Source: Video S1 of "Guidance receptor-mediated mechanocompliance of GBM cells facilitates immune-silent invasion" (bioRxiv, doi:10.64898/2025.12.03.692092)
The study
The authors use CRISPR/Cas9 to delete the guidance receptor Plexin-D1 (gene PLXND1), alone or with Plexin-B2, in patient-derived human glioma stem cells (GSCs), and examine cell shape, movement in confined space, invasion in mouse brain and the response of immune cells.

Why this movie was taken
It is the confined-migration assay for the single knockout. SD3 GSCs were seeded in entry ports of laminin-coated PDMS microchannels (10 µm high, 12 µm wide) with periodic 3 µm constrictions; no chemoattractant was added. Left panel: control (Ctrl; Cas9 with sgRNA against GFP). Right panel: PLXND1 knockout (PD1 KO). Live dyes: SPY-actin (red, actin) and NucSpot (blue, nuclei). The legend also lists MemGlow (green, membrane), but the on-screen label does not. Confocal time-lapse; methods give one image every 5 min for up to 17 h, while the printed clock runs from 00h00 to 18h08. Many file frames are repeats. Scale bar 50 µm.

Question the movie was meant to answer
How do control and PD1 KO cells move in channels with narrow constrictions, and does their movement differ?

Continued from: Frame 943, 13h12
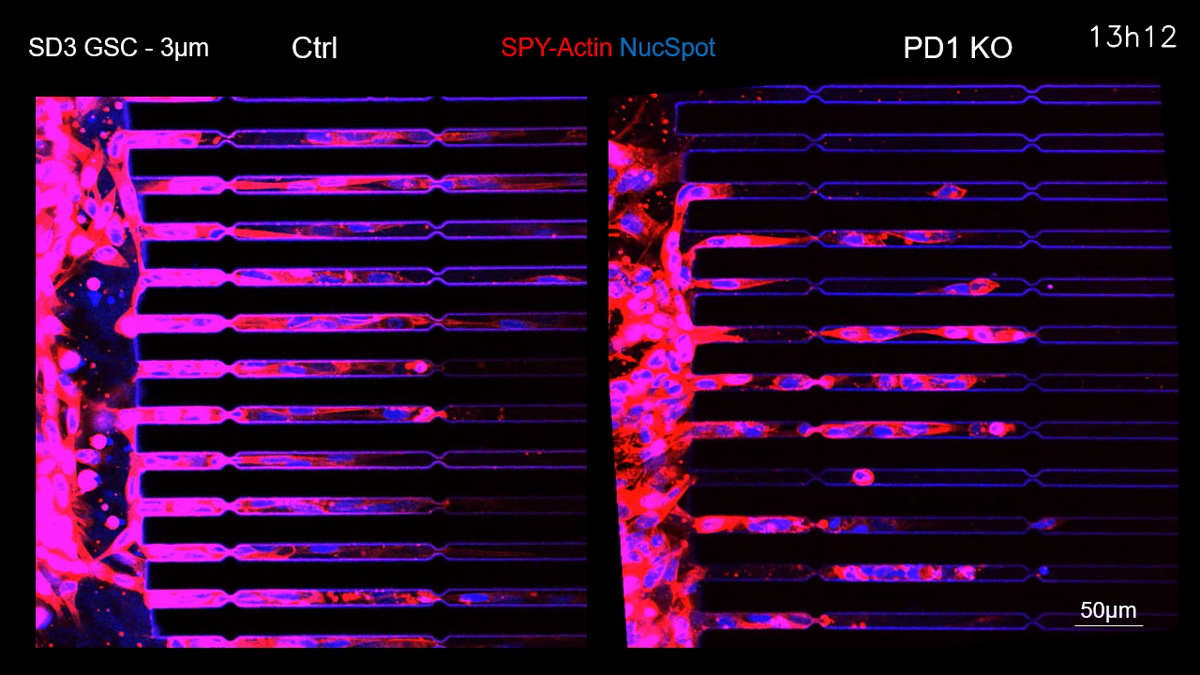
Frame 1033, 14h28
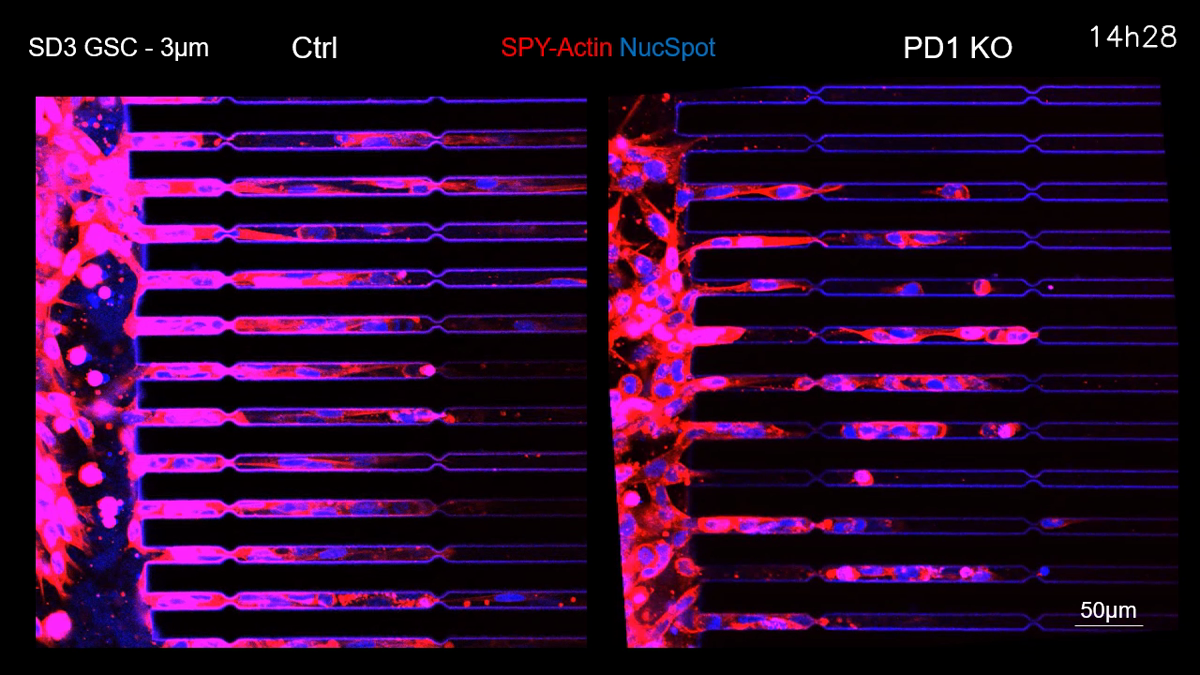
Knockout cells still enter and explore new space, and one now backs out of a stalled contact. The cell that rounded the port corner stretches down its empty channel and, by 14h28, threads an actin-rich tip through the first constriction at roughly 1 µm/min while its nucleus stays on the port side. In the stalled pair, contact holds until about 14h03; the trailing cell, whose process already pointed portward before it moved, then lies some 50 µm back by 14h28. A new front formed before separation fits gradual repolarization better than abrupt repulsion.

In a crowded knockout channel, several nuclei pass the first constriction in quick succession by about 13h50, and the group then pulls free of the cells behind. Elsewhere, a rounded knockout cell alone in its channel shrinks without producing daughters, favouring failing health over mitosis. The living cell beyond the second constriction advances a little, then drifts back toward the gap; the round remnant in the next channel does not move.

Control port cells spread back over the upper gap; lower down, another stretched bridge is lost by 13h48. A control nucleus beyond the second constriction advances about 25 µm, while behind the broken control file the empty stretch persists.

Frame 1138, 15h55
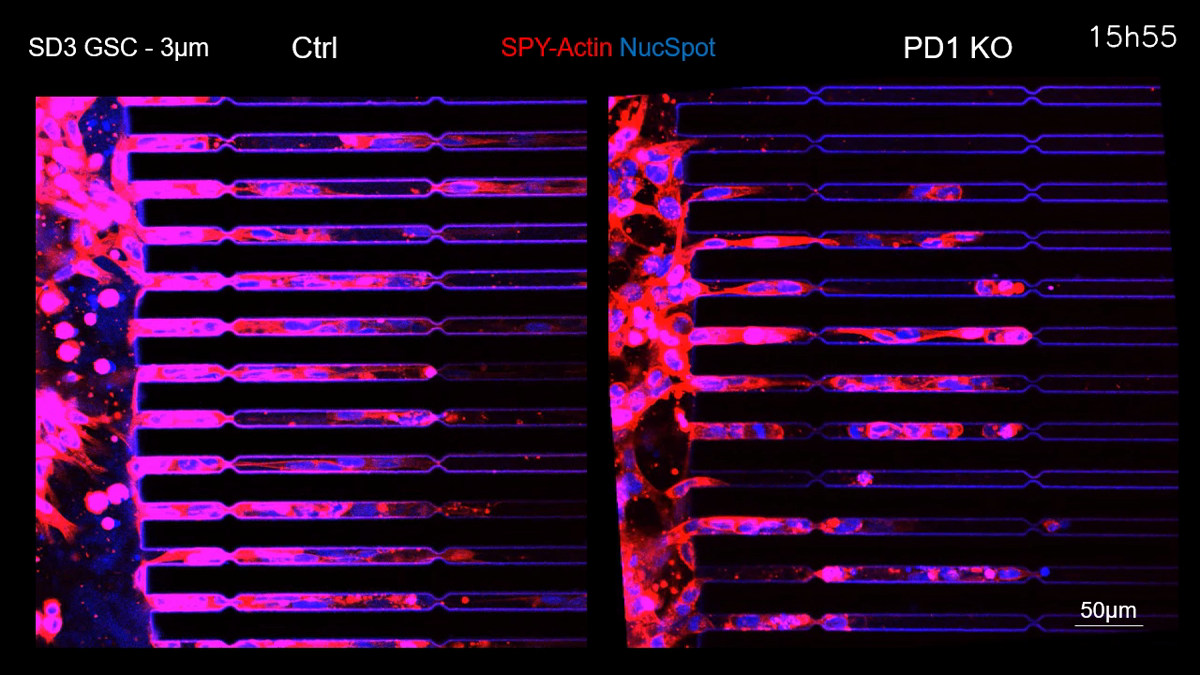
Knockout cells now cross the first constriction quickly. The stretched cell with actin already through has its nucleus in the gap at about 14h48 and beyond it by about 15h00. It then closes on the quiet cell ahead, and the two lie together by 15h55. In another channel, a nucleus emerges by about 15h40. Fast release after the actin leads fits the earlier picture of force building until the nucleus yields. The trailing cell that had backed away turns again and rejoins its rounded neighbour, so polarity in these cells can flip within an hour or so.

Beyond the second constriction, the living knockout cell drives a process back portward through the gap by 15h05, holds it until about 15h30, then rounds and at 15h55 appears to break into separate chromatin and actin bodies. It reached the far side alive but may now be failing. The isolated shrunken cell also looks fragmented, supporting death.

A control cell in mid-channel divides too, with a plate from about 14h40 and separated chromosomes by 15h25. In the lower control port, spread cells keep withdrawing and few bridges remain, while the upper port stays joined to its channels. The knockout port also opens a gap. One control front withdraws from the first constriction, while others extend actin beyond the second.

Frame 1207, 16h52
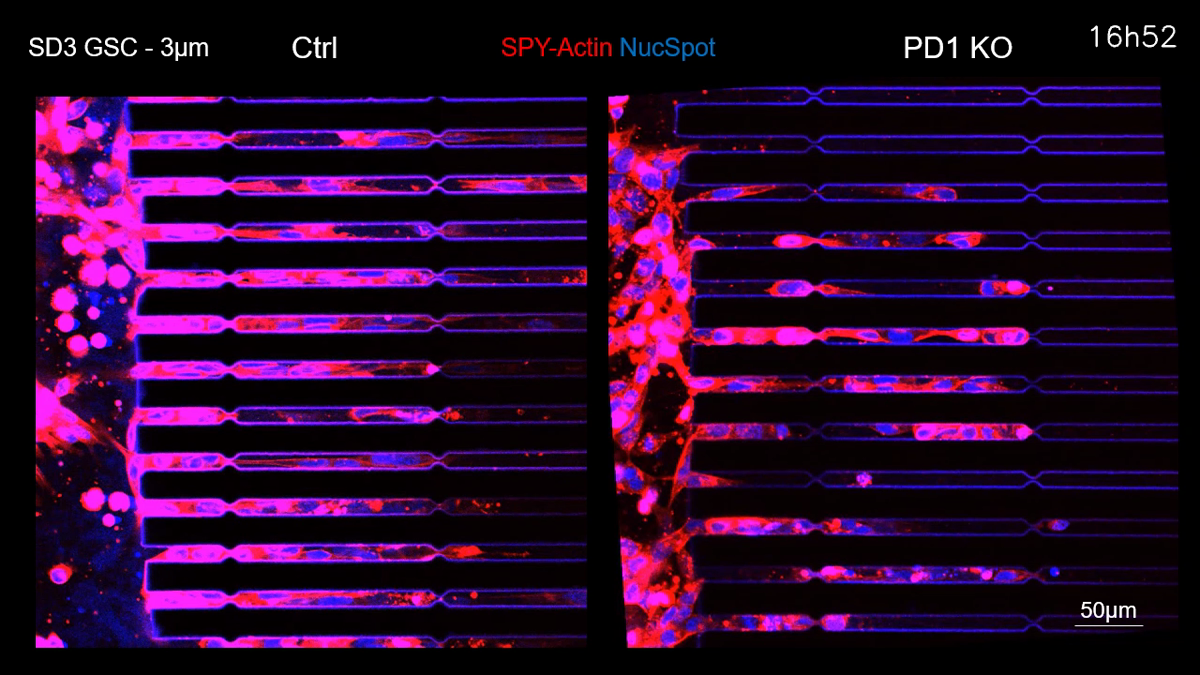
Knockout cells in two more channels are loading onto the first constriction in the usual order, front first and nucleus waiting. At 15h55 they stretch from the port: one leading cell in one channel, two overlapping cells in the other. By 16h52 their rears are drawn up around nuclei just port-side of the gap while actin tapers roughly 30 µm beyond. Rear adhesions probably release late, and actomyosin contraction then shortens the cell against a nucleus that has not yet yielded.

A detached knockout group advances some 40–50 µm and joins the compact body waiting at the second constriction, where it packs tightly without a clear nuclear crossing. That body collapsed and split hours earlier, so a dead cell may be plugging the gap. A control channel has a similar dense body lodged at its second constriction with cells behind it, so such a plug is not specific to the knockout. Beyond the second gap, the knockout cell that rounded up stays compact.

Around the control port, more rounded bodies collect as spread cells withdraw, fitting detachment or death, while a slender process reaches across the lower gap from about 16h16. Knockout cells partly respread over their own port gap. Control files change little, though one elongated cell presses toward its second constriction.

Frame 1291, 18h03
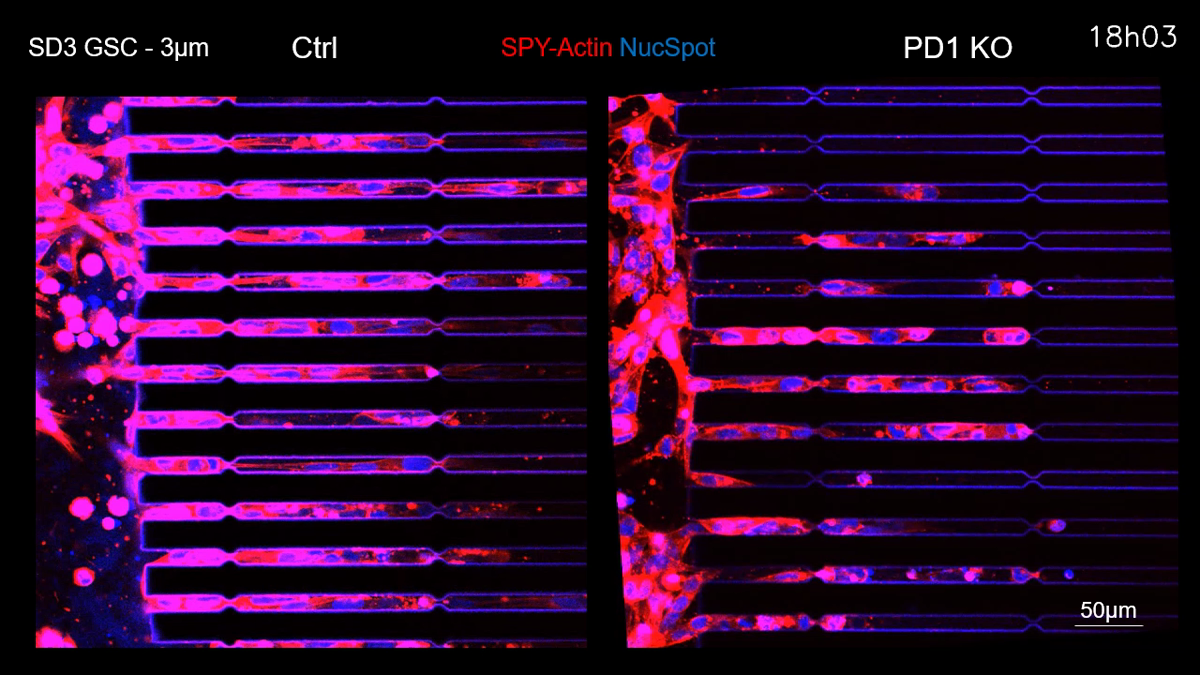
The knockout nuclei held at the first constriction now yield, completing the load-then-release sequence. In both channels chromatin straddles the gap at about 17h25 and lies beyond it by roughly 17h45–17h50, the rear following by 18h03. Both had already let go of the port, and no file pushed from there, though one channel holds two close cells that may have pushed each other; front traction and rear contraction are the likely forces.

Control cells now show reversible polarity too. One beyond its second constriction backs up roughly 35 µm. In another channel, a thin actin-rich process passes the first gap and meets a cell moving portward by about 17h53. Reversal is therefore not a knockout-only trait.

Cohesion also changes locally: one knockout file parts from the compact body at its second constriction and retreats about 35–40 µm portward. Behind the second gap of another channel, a knockout nucleus waits, while the round remnant beyond it shifts some 15 µm outward without any actin front of its own, so it was probably carried. In the control port, a cell pulls its body partly across the cleared gap toward a channel mouth. Unequal loading still prevents a fair speed comparison.

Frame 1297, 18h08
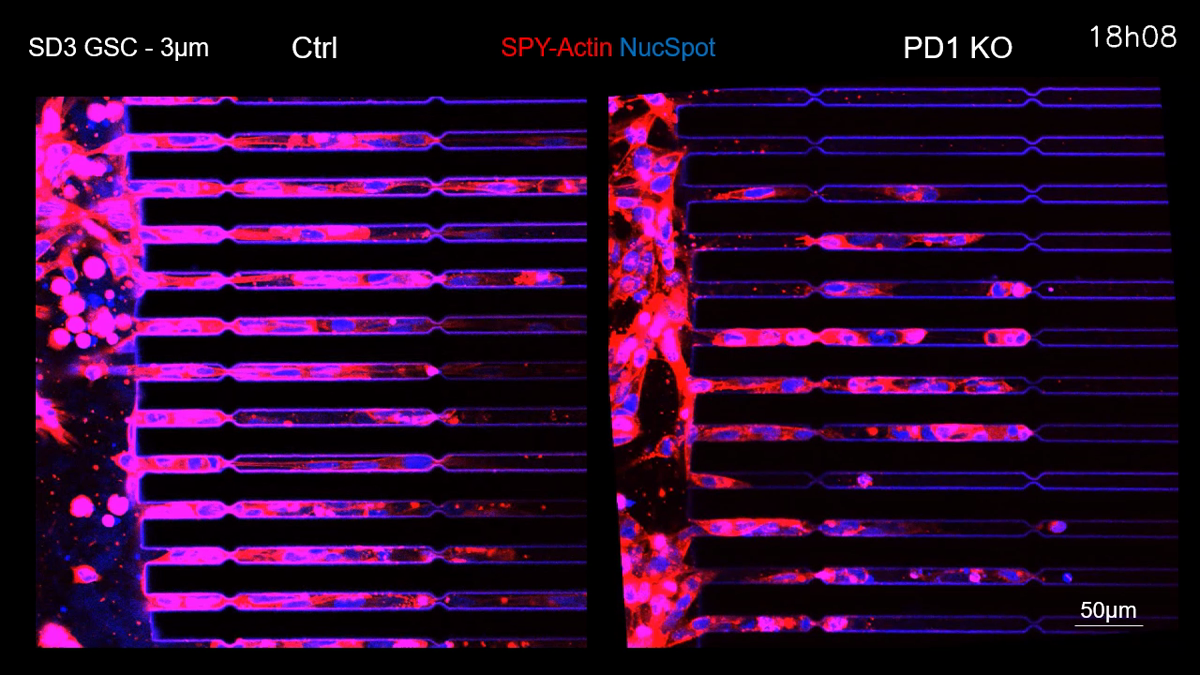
Rear release continues in the knockout while the control files barely change over this last five-minute step. The knockout cell entering one of the upper channels draws its thin, actin-rich tail away from the port by some 15 µm, while its nucleus hardly moves. A knockout file farther down pulls its rear about 10 µm in from the channel mouth without its front advancing, so it shortens. Both fit rear adhesions letting go under actomyosin tension, though neither adhesion nor myosin was imaged. No nucleus newly clears a constriction in either genotype.

At the control port, the rounded bodies shift slightly against one another, as expected of loosely attached or dead cells.

Overall, the movie shows that cells lacking Plexin-D1 can polarize, squeeze their nuclei through 3 µm gaps and reverse, as control cells also can. Control cells reach farther as files, but they began with fuller channels and a more crowded port, so these frames alone cannot assign that difference to Plexin-D1.

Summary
Glioma stem cells move through these channels by extending an actin-rich front, which probably grips laminin, and then bringing a bulky nucleus through the 3 µm gap. Traction and rear contraction are the likely forces, though neither adhesion nor myosin was imaged. At 00h00 control cells already fill the first segments from a packed port, while knockout cells are sparse. By 03h24 one knockout cell shows the order clearly: actin through, nucleus waiting, nucleus pinched, nucleus released. One isolated knockout cell crosses at 10h03–10h59, so pushing by neighbours is not required. Cells of both genotypes also divide inside the channels.

Control cells advance mainly in files, with nuclei past the second constriction in one channel from about 05h22 and in five by 09h32; some leaders leave the field, and one file breaks apart from about 12h20. Knockout cells advance singly and in files, and several reverse, two of them by threading back into a constriction (01h05–03h24). One living knockout cell clears the second constriction at 12h05–13h12, then turns back and rounds up. The control port thins, mostly in its lower part, and rounded bodies collect there.

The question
The movie answers partly. Both genotypes squeeze nuclei through the first constriction, actin leading, and a knockout cell can do it twice. Loss of Plexin-D1 therefore does not abolish confined migration or nuclear squeezing. The populations do differ in reach: five control channels have living nuclei past the second constriction, against one knockout channel; a second knockout channel has only a round remnant there. Single knockout cells move at about 1–1.6 µm/min but often stall in mid-channel, reverse or die after the first gap, so a loss of persistence would explain the picture better than an inability to squeeze. But 00h00 shows unequal loading and crowding. Without matched density, replicates and tracking, I cannot assign the difference to Plexin-D1 or claim a speed difference.

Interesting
1. Several knockout cells pass one gap and then stop, reverse or round up; groups also stack before the second gap, sometimes behind a dead cell. Control groups stack too, so plugging by remnants, weak persistence or damage after squeezing could each contribute. The stacking is clear; its cause and genotype dependence are not. Track equally loaded cells through serial gaps with viability, lamin and DNA-damage reporters, and add Plexin-D1 rescue.

2. Nuclei wait for variable times, then release within about 10–40 minutes. A force or nuclear-softening threshold is possible. I am confident of the pattern in several knockout cells, not of the mechanism. Image myosin and nuclear shape while inhibiting myosin or altering lamin A/C.

3. Cells divide between the walls. Chromosome plates lie across the channel and separate along it in knockout (03h49, 10h46, 12h59) and control (05h17, 15h25). One knockout cell stays condensed from 00h57 for over three hours and collapses, probably dying; its chromatin ball is then carried through the gap (07h12–07h25). Confinement, phototoxicity or chance could cause the failure. The divisions are clear, but one failure says nothing about genotype. Count mitotic outcomes in both genotypes with less light and with wider channels.

